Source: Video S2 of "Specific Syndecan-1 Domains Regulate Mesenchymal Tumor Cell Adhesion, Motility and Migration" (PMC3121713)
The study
The authors stably express full-length human syndecan-1, or truncated versions of it, as EGFP fusions in two human mesenchymal tumor cell lines (B6FS fibrosarcoma and STAV-AB malignant mesothelioma) and test adhesion, chemotaxis, random movement and wound closure.

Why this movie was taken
It is one of ten representative movies of the random movement assay, one per transfectant. This one shows B6FS cells carrying RMKKK/EGFP, a construct containing only the short RMKKK motif of syndecan-1, described as a nuclear localization signal. The control, in a separate movie, is B6FS with EGFP alone. Cells were seeded in a glass-bottom 12-well plate, incubated for 6 h at 37°C, then imaged on an inverted microscope with a 10x dry objective in normal culture conditions, every 15 min for 16 h (65 frames). Single panel; the frames are greyscale and appear to be transmitted light, with no fluorescence colour visible. No clock or scale bar is visible in the frames supplied.

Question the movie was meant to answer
How do individual cells expressing this construct move over time, in total path length and in final displacement?

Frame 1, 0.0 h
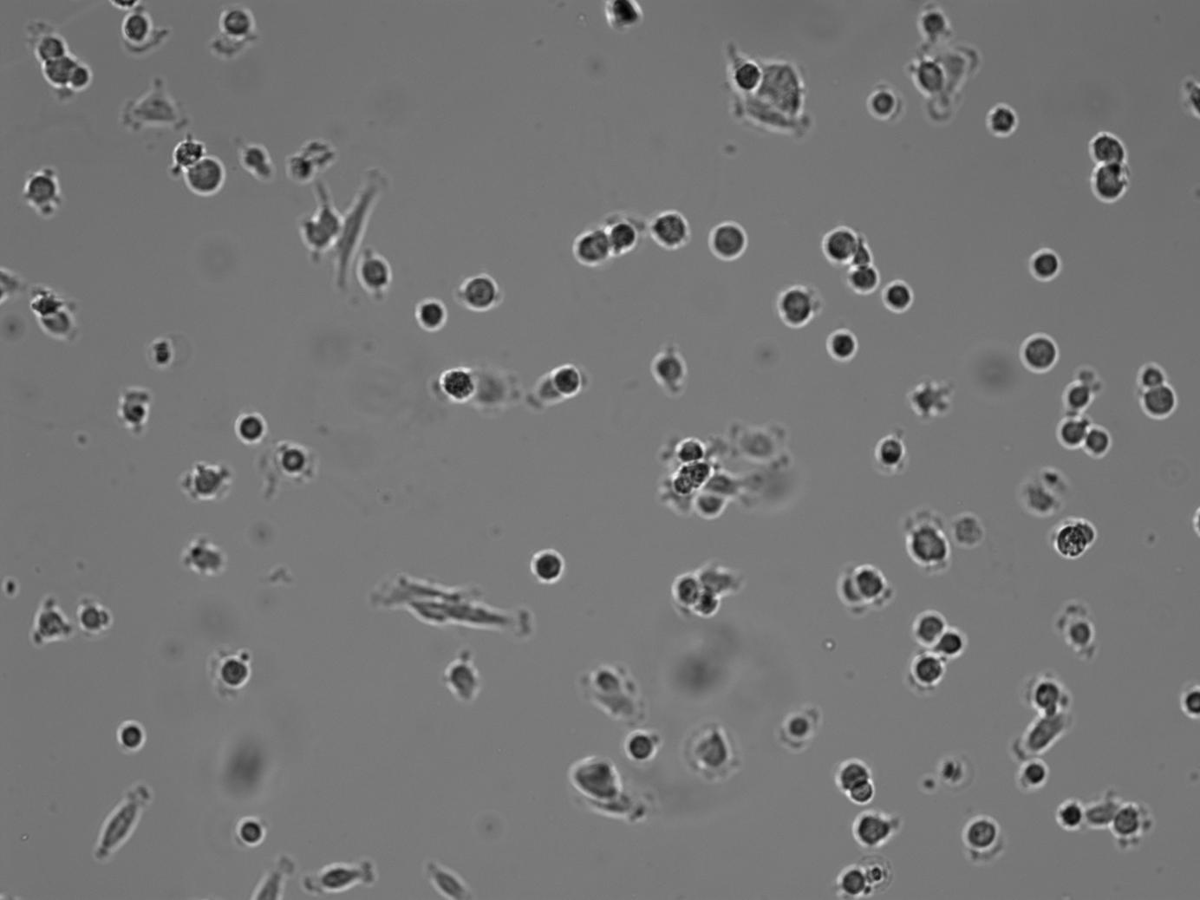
These B6FS fibrosarcoma cells crawl singly, in uniform medium with no imposed gradient, so direction must come from within each cell. In mesenchymal cells generally, actin polymerization pushes the front outward, integrins grip the substrate, and myosin contraction pulls the rear along. Full-length syndecan-1 normally sits at the cell surface, where its heparan sulfate chains bind matrix and growth factors. RMKKK/EGFP lacks the domains for that role, so any effect on movement would have to come from elsewhere, plausibly the nucleus: in earlier fluorescence work on B6FS cells this fusion was distinctly nuclear, while EGFP alone stayed cytoplasmic (PMC2750749). Transmitted light does not show where it is here. The assay asks how far each cell travels and how much of that path becomes net displacement; persistence separates the two.

About 6 h after seeding, the population is only partly spread. Most cells are still round and refractile, singly or in small clumps. Many are probably weakly attached, though some of the larger smooth ones may have rounded for mitosis. Others have begun to grip, pushing short knobs or a thin ruffled skirt around the whole rim without a dominant front. A minority are already elongated spindles or broad, flat cells, the shapes best suited to crawling. A few coarsely granular round cells may be dying. One frame cannot yet show movement.

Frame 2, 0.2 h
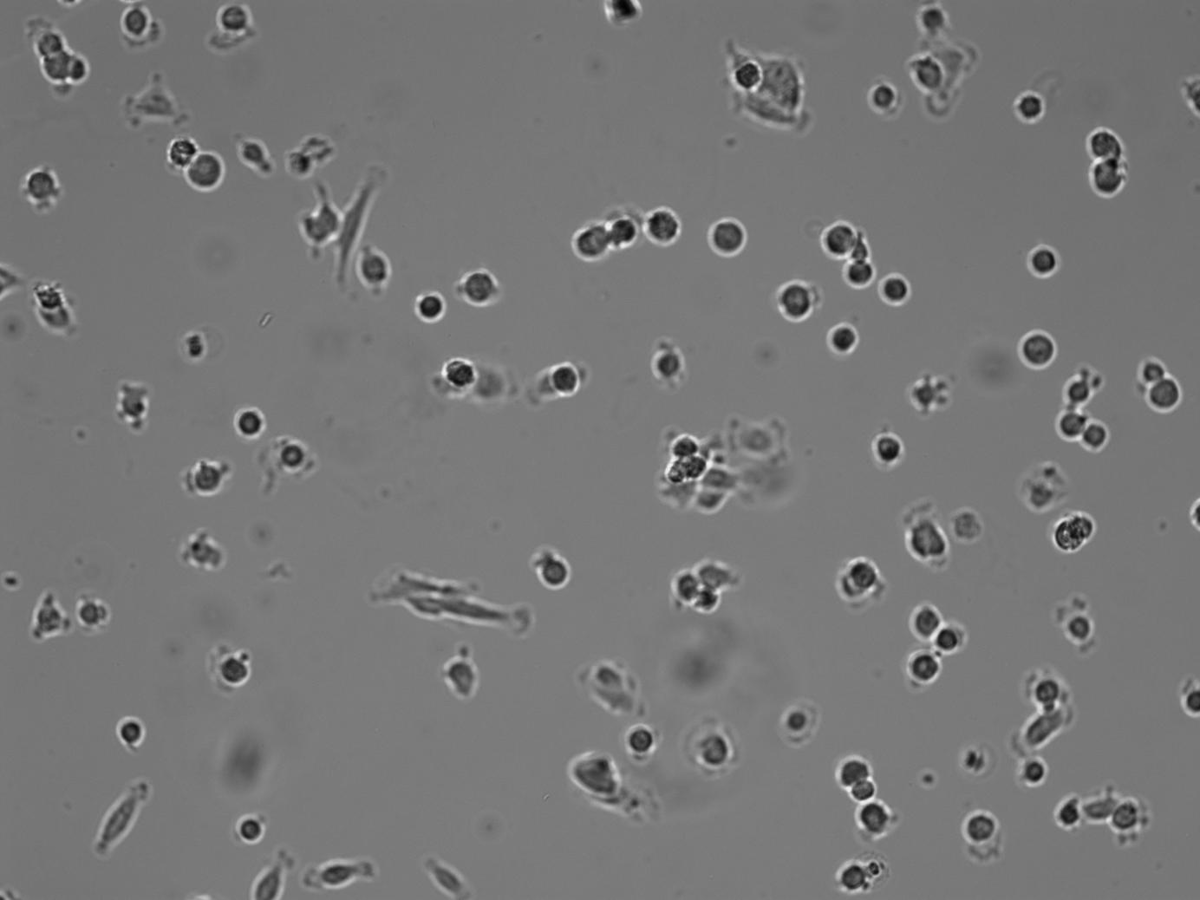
Most of the population is still establishing adhesion rather than travelling. Over these 15 min the spindles and broad cells barely leave their places, so a migratory shape does not yet mean fast migration. One smooth, round cell just beyond the tip of the paired spindles pushes out a lobe on one side. This is an early break in symmetry, probably driven by local actin assembly or a pressure-driven bleb; one frame cannot say whether it will grip. Within the central clump, a flattened margin becomes clearer beside the granular cells, suggesting continued spreading.

A few small, compact cells shift by roughly a cell diameter or a little less, well beyond the slight shift shared by the whole field. Faint thin skirts around them would fit lamella-driven crawling, but they all go in broadly the same direction, so drift of weakly attached cells remains possible. Consistent individual paths in later frames would favour crawling. Movement is thus very uneven between cells carrying the same construct.

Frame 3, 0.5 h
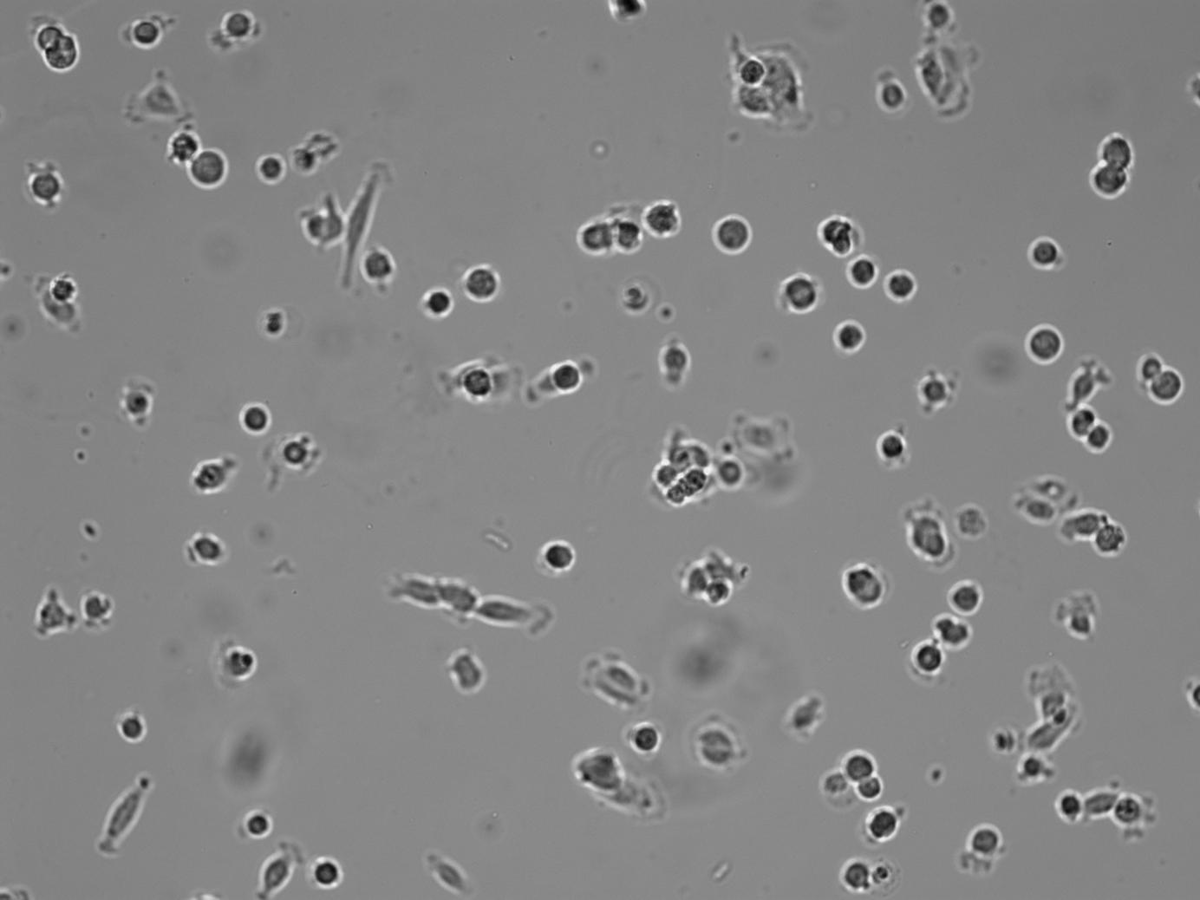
The population is still trading round shapes for gripping ones, but attachment remains reversible. Several cells in and around the lower clusters flatten: one that was round with a thin skirt elongates, and another spreads a broad ruffled lamella to one side, the first clear fronts among these cells. Actin-driven protrusion is probably outrunning the cortical tension that kept them round, as new integrin contacts hold.

Others go the opposite way. A short spindle at the lower edge contracts into a compact refractile ball, through either weakened adhesion or mitotic rounding; division would decide. The lobe on the round cell beside the paired spindles has withdrawn, so that break in symmetry did not hold. The paired spindles now lie more end to end, with three bodies visible, so contacts are rearranging.

A tiny cell with a faint skirt apparently jumps over two cell diameters. Another appears in an empty patch. Both favour loosely attached cells drifting or settling, which would inflate path length without crawling.

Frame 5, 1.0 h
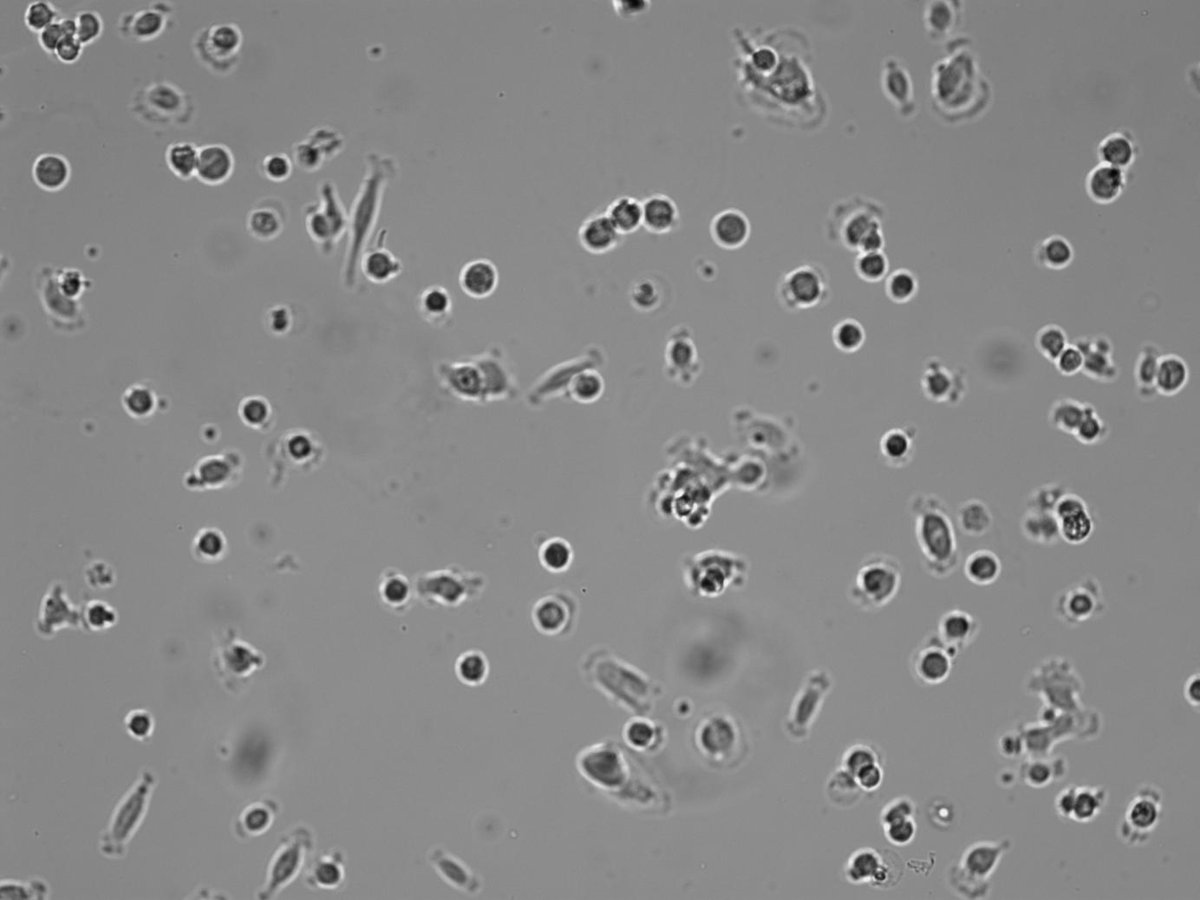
Contacts between cells are breaking, and the freed cells are changing shape more than they travel. The three-cell chain pulls apart within 15 min: one end cell rounds and the middle one keeps a short, spread body. The other end cell first moves off as a spindle for about a cell diameter, then rounds too. Contractility probably overcame weak cell-cell and substrate contacts.

Elsewhere adhesion gains: several short cells lengthen into spindles, and the central clump extends a wider lamella. The long spindle still barely moves, so polarity alone is not producing displacement.

A large, smooth round cell near the far-side cluster gives way, between the last two frames, to two smaller touching cells, most likely a division. Some smooth round cells may therefore be mitotic rather than poorly attached, and tracks must account for daughters. The lower-edge spindle that balled up has regrown knobs without dividing, favouring temporary retraction. Additional cells join the corner pair abruptly; drift or division could explain this.

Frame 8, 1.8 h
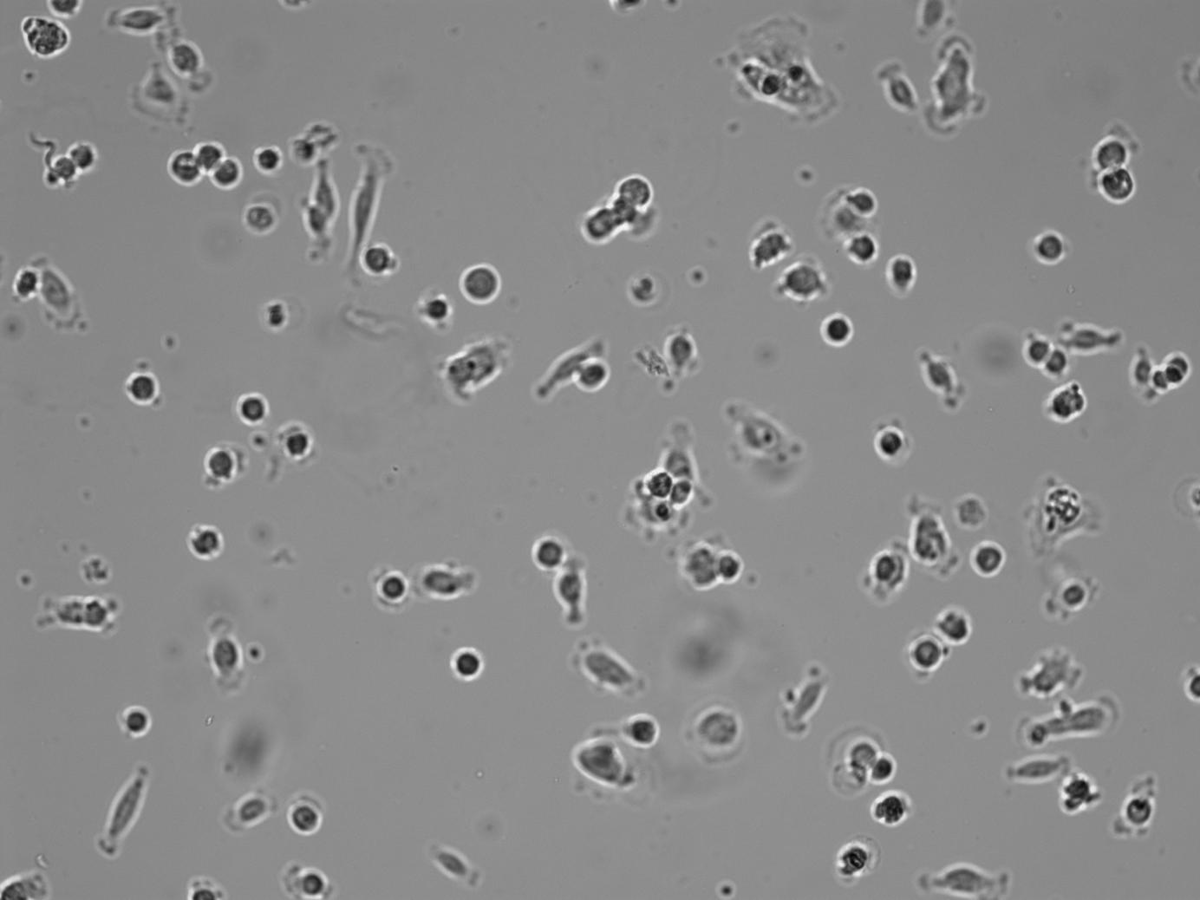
Proliferation is now reshaping the population alongside spreading. At least three large, smooth, round cells each give way to two smaller touching bodies: one in a pair near the long spindle, one farther toward that side, and one at the opposite edge. Division is the best reading, so some of the smooth round cells had probably rounded for mitosis rather than through weak attachment. The daughters remain mostly round, presumably before readhering. A fourth smooth cell becomes a knobbly chain by 1.2 h, then a compact, uneven body beside a neighbour; violent blebbing, division or death could explain it.

Elsewhere, cells leave clumps by flattening. The lower far-side cluster resolves into distinct spread cells and spindles, and a cell from the central clump flattens separately. Polarity remains reversible: a lower-edge spindle shortens, shifts about a cell diameter and rounds, while another cell shortens and re-elongates on a new axis. The long spindle still barely moves, so remodelling exceeds net displacement.

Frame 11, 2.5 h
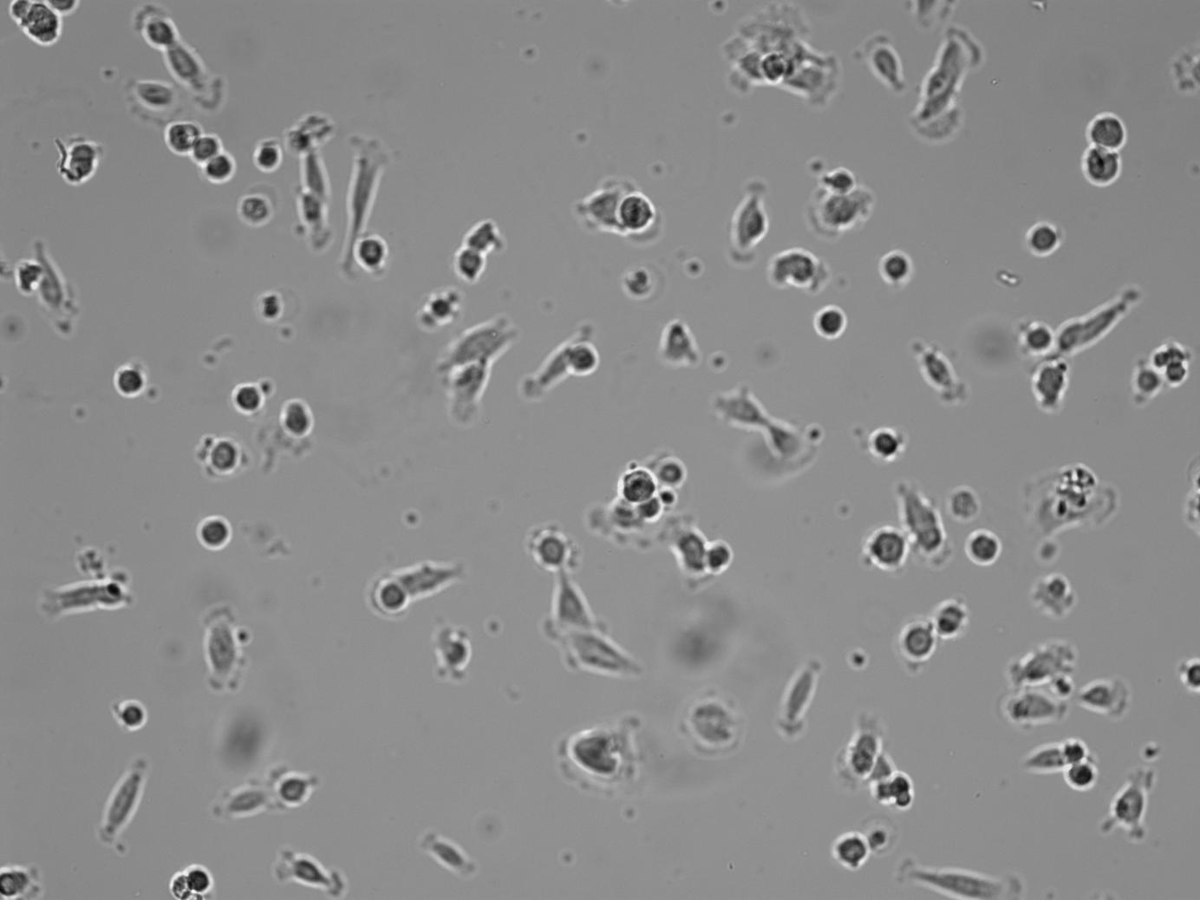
Spreading now outpaces retraction: more cells turn round bodies into polarized ones. A lone compact cell below the centre flattens and grows knobs, and the spindle in the far-side cluster roughly doubles in length, reaching away from its neighbours. The cell that had blebbed into a knobbly chain survives: it grows lamellae by 2.2 h and is a spindle by 2.5 h, so its blebbing was probably a passing cortical instability and not death. Adhesions probably now withstand cortical tension. Reversals continue: in one round pair, a cell lengthens, then rounds again within 15 min.

The large smooth cell near the long spindle becomes two touching bodies, most likely another division. Differently, the flattened cell that left the central clump stretches, then narrows to a thin waist between two spread bodies. Without visible rounding, opposing fronts pulling it apart, or two overlapped cells separating, seem likelier than ordinary mitosis; the bridge has not parted.

Spreading also creates new contacts, as two elongated cells meet below the central clump. Both long spindles remain nearly stationary, so extension still yields little displacement.

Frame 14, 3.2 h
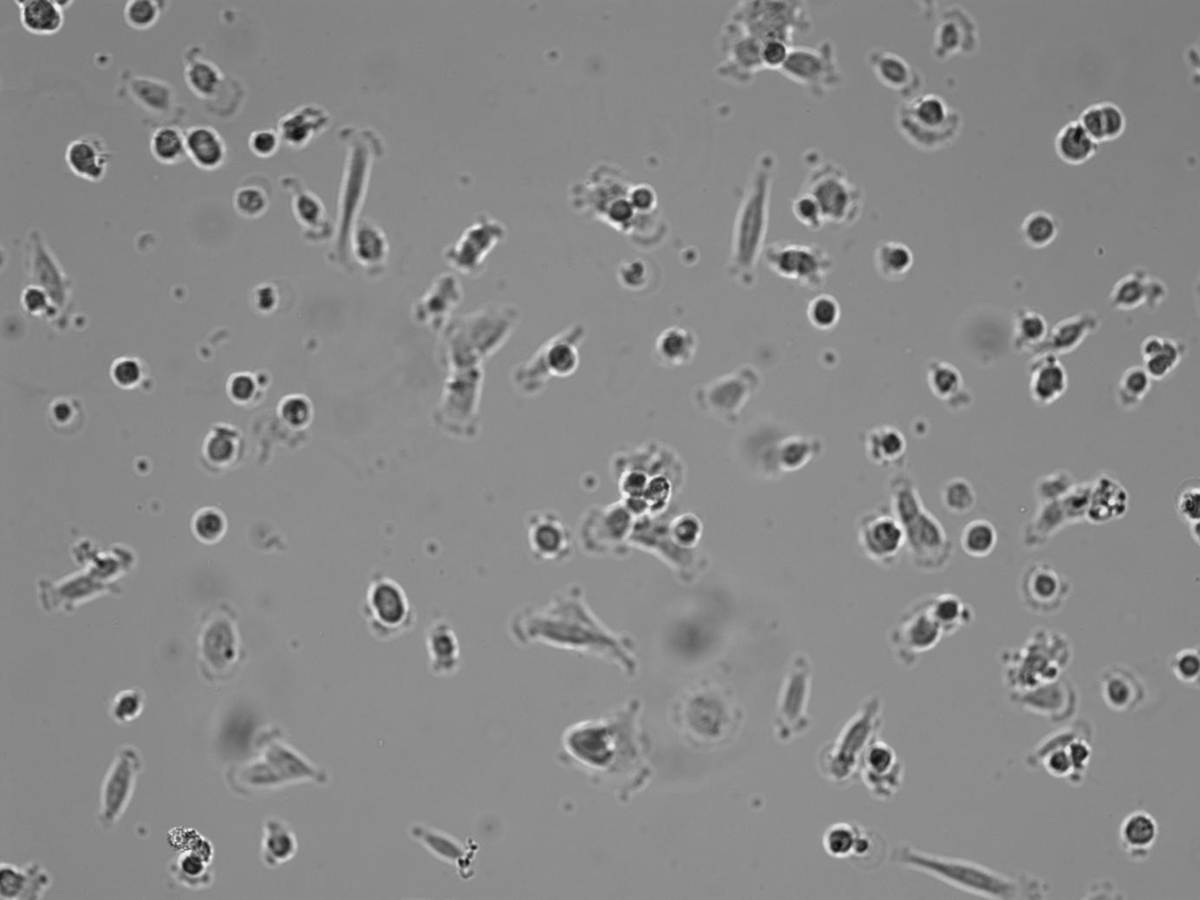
Elongated bodies are now breaking into shorter, separate cells. The thin waist of the cell beside the central clump parts within 15 min, and its halves round up, then respread singly. The long spindle near the far-side margin likewise resolves into two smaller bodies, and two end-to-end pairs near the other long spindle come apart. Opposing fronts probably pull until a weak junction fails and elastic cortex recoils; late separation of daughters also fits. This recoil gives quick, short displacements without sustained crawling.

Proliferation continues: the round body on the flattened cell above the centre, and the large smooth one in the central clump, each give way to two, and one of the far-side smooth pair now shows a cleft. A round-and-spindle unit becomes one large oval, possibly mitotic rounding.

Near the lower edge, one of a small pair becomes a beaded chain, then a granular mass on its still-round partner. Apoptosis is possible, but the earlier chain-like cell recovered, so violent blebbing also fits. Elsewhere, a spindle lengthens markedly with little net movement.

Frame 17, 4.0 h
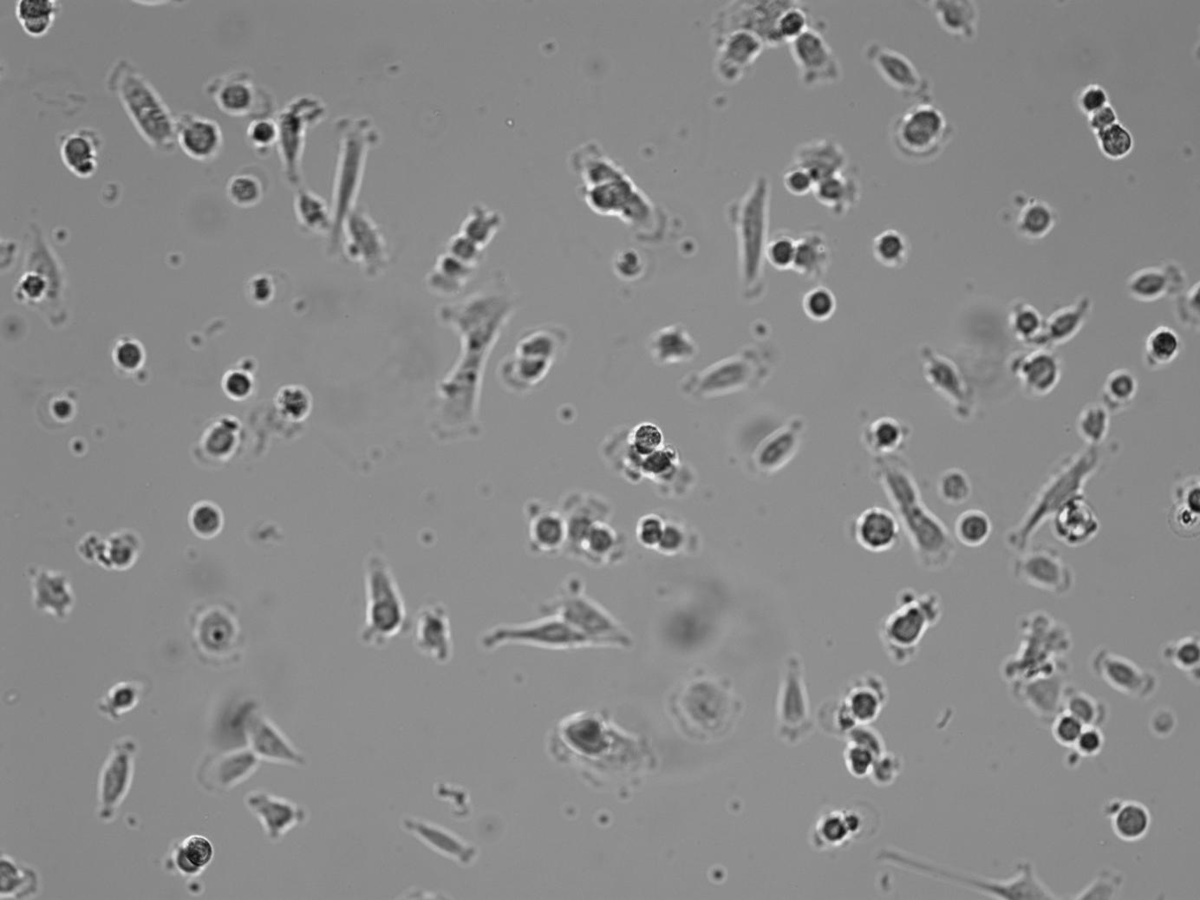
More cells are acquiring a long axis, while clumps break up. Three cells right of centre and a formerly oval cell at lower left lengthen into spindles and hold that shape to 4.0 h. Their adhesions are probably maturing enough to stabilise polarity for now, yet their centres hardly shift. The spindle at the lower edge shows the clearest front and rear so far: its body moves on by about two cell diameters between 3.2 and 4.0 h, with a broad front at the limit of view, while a long thin tail stays anchored at its tip. Protrusion and forward pull are probably outpacing rear release.

The central clump splits within one 15 min step into a coarsely granular remnant and two small groups, whose flat cells shorten. Released tension would explain this quick recoil; the granular cells may be dying. At the left margin, a spread cell likewise separates from a granular partner and contracts to a star.

Polarity still fails in places: a lower-right spindle collapses into a cluster of round bodies. Two spread cells left of centre now form a continuous hourglass, probably overlapping or tightly joined rather than fused.

